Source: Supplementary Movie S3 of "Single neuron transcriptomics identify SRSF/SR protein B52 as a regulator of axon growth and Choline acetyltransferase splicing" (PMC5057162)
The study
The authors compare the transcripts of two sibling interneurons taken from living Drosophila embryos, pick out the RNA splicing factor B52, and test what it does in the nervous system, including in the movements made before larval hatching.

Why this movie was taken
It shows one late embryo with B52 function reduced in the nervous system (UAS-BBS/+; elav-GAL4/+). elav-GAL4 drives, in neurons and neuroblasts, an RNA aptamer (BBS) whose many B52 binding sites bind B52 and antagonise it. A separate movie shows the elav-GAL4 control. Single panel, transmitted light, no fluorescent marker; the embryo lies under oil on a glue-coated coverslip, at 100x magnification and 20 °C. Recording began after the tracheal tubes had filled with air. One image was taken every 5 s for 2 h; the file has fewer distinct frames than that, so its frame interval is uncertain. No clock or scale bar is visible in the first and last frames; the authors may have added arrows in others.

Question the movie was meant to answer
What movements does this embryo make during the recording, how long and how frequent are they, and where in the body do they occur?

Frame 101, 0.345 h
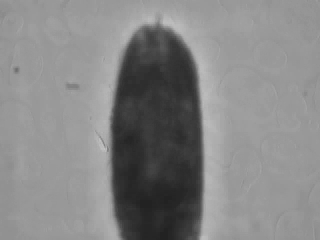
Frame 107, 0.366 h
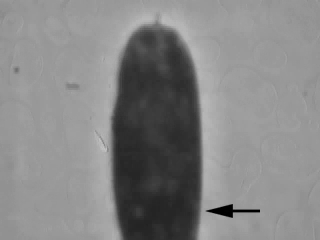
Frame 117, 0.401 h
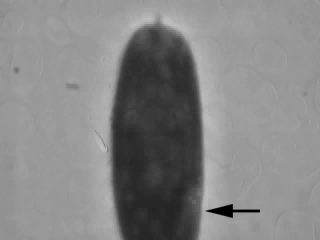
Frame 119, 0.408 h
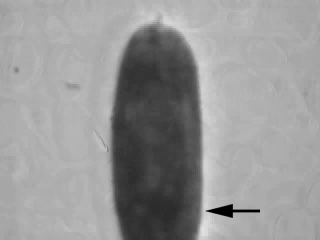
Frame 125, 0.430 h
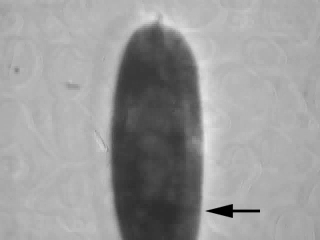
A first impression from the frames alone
Brief twitches return to the same shoulder, three of the five within about 11 minutes late in the recording. Seen: the body wall of this shoulder is drawn in at 0.225, 0.789, 1.472, 1.599 and 1.648 h, mostly for one file frame and between bouts, with no gap farther back in the trunk beforehand. The gaps between twitches shorten from about 34-41 min to about 8 and 3 min. Inference: motor neurons of one anterior hemisegment may have a lower threshold than their contralateral partners, and may become more excitable with time. A fixed viewing angle could instead make gaps on this side easier to see.

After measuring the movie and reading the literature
One shoulder dents repeatedly, at the same spot
In one fly embryo close to hatching, 10 of 14 brief dents seen on one shoulder have nearly the same shape and place, against 5 of 14 on the other side, which moves as often; the dents do not become steadily more frequent.

What fails comes first. The dents do not come steadily faster, and the side is not shown to be favoured in number. Whether a nerve, a muscle or a crease fixes the place was not testable here: there is one BBS embryo, one mounting and no neural recording.

The embryo lies still between bouts, so a small pull on the body wall shows as a bright gap inside its resting outline. All five listed dents are real: each reaches 0.17-0.30 of background on the image-left shoulder, where still frames stay below 0.04, and the trunk shows no comparable gap in those frames.

The list is incomplete. Similar left dents occur at frames 71, 91, 200, 213 and 430. With all matches counted, intervals show no trend (rho +0.19 to +0.32, p>0.4), and three of five in 11 minutes is unremarkable (p=0.28). The file seems to hold one distinct image per roughly 19 s instead of 5 s (inferred), so many short twitches must be missing.

The other side moves too. At the lowest threshold there are 14 left and 14 right events, five one-sided on each; at higher thresholds the left has more (14/9, 13/7). Both edges are equally sensitive.

What remains is shape. Ten of 14 left events share one profile, against 5 of 14 right events (p=0.021); 16 of 18 analysis settings give p<0.05 and two do not. Position alone is weaker, 9 of 14 against 7 of 14 (p=0.20), because many right events sit near the head tip. Events minutes apart are not independent, and the settings were chosen after seeing the data.

A repeated shape needs no excitable hemisegment. Two dents (67, 471) come with weak retraction opposite, others with a full right dent, so the left dent may be part of a graded head pinch, and a fixed crease would repeat equally well. No roll between rests was evident. The single control shows no such shared profile (at most 1 of 7 left, 3 of 17 right), but its noise is higher and its head shape differs.

The paper defines these unilateral twitches, plots their increase and marks this shoulder with arrows in three periods, without analysing recurrence or side in what I read. Unilateral twitches and head pinching are known in wild-type embryos (PMC10713690). I conclude: ordinary late-embryo twitching, with one repeatable left site in one embryo as a minor detail; the acceleration is rejected and the excitability reading unsupported. Blind scoring of many embryos of both genotypes, in both mountings and at 5 s, would test it.

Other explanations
1. A lower threshold in one left anterior hemisegment. For: 10/14 alike. Against: right-only events are as common at the low threshold (5 vs 5), position alone is not significant (9/14 vs 7/14, p=.20), no neural signal. About 0.10; with excitability rising in time, about 0.03 (no trend).
2. Passive mechanics (fixed fold, shell contact) shows any head movement at the same spot: same shape at different amplitudes, co-occurring right-apex retraction. Against: in 227 and 430 nothing else obvious moves. This is a version of the best explanation and about half of its 0.75.
3. Viewing bias. Pure edge-contrast bias is excluded by synthetic shifts; change of roll during the movie is not evident; a constant view that hides dorsal or ventral right-side dents is not excluded. About 0.08.
4. Image artefact (arrows, illumination step 119-178, compression): arrows lie outside the measured band, dents occur without arrows (200, 457, 471), the bright stretch was excluded. <0.02.
5. The apparent acceleration comes from an incomplete list and sparse sampling: about 0.9.

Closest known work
Nearest opened: PMC10713690. Wild-type Drosophila embryos begin with brief isolated unilateral twitches and sporadic head pinching, then rest with occasional uncoordinated contractions; puc mutants stay in the twitching stage. Same: kind of movement, arrested-maturation idea. Different: gene, muscle reporter; no repeated one-sided site in the passages read. Left as new: only that in one embryo 10 of 14 left shoulder events share a profile.
PMC5057162 (source, opened): same movie, arrows mark the twitches; no site or side analysis.
PMC3631234 (opened): early twitches, uncoordinated bursts, then waves; no site recurrence in the passages read.
PMC4637366 and PMC3156121 (abstracts in search only; not opened): larval fictive patterns and head sweeps; later stage.

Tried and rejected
Progressive shortening: rejected. Left count excess: 14 vs 14 at the low threshold; the larger left counts at higher thresholds (14/9, 13/7) were not tested further. Position-only concentration: 9/14 vs 7/14, p=.20; significant only at stricter settings. Same-profile test: fails in 2 of 18 settings (p=.10, .08). "Scattered right side": my earlier wording was too strong, since 7 of 14 right events lie near the apex. Template built from left events (1 right match) is biased and not used for the side comparison. Roll during the movie: not evident. Whole-movie baseline confounded by the illumination step, replaced by a local median. A check failed on a syntax error; rerun as a check. Limits: one embryo, dropped images, non-independent events, post hoc settings, anatomical side unknown.

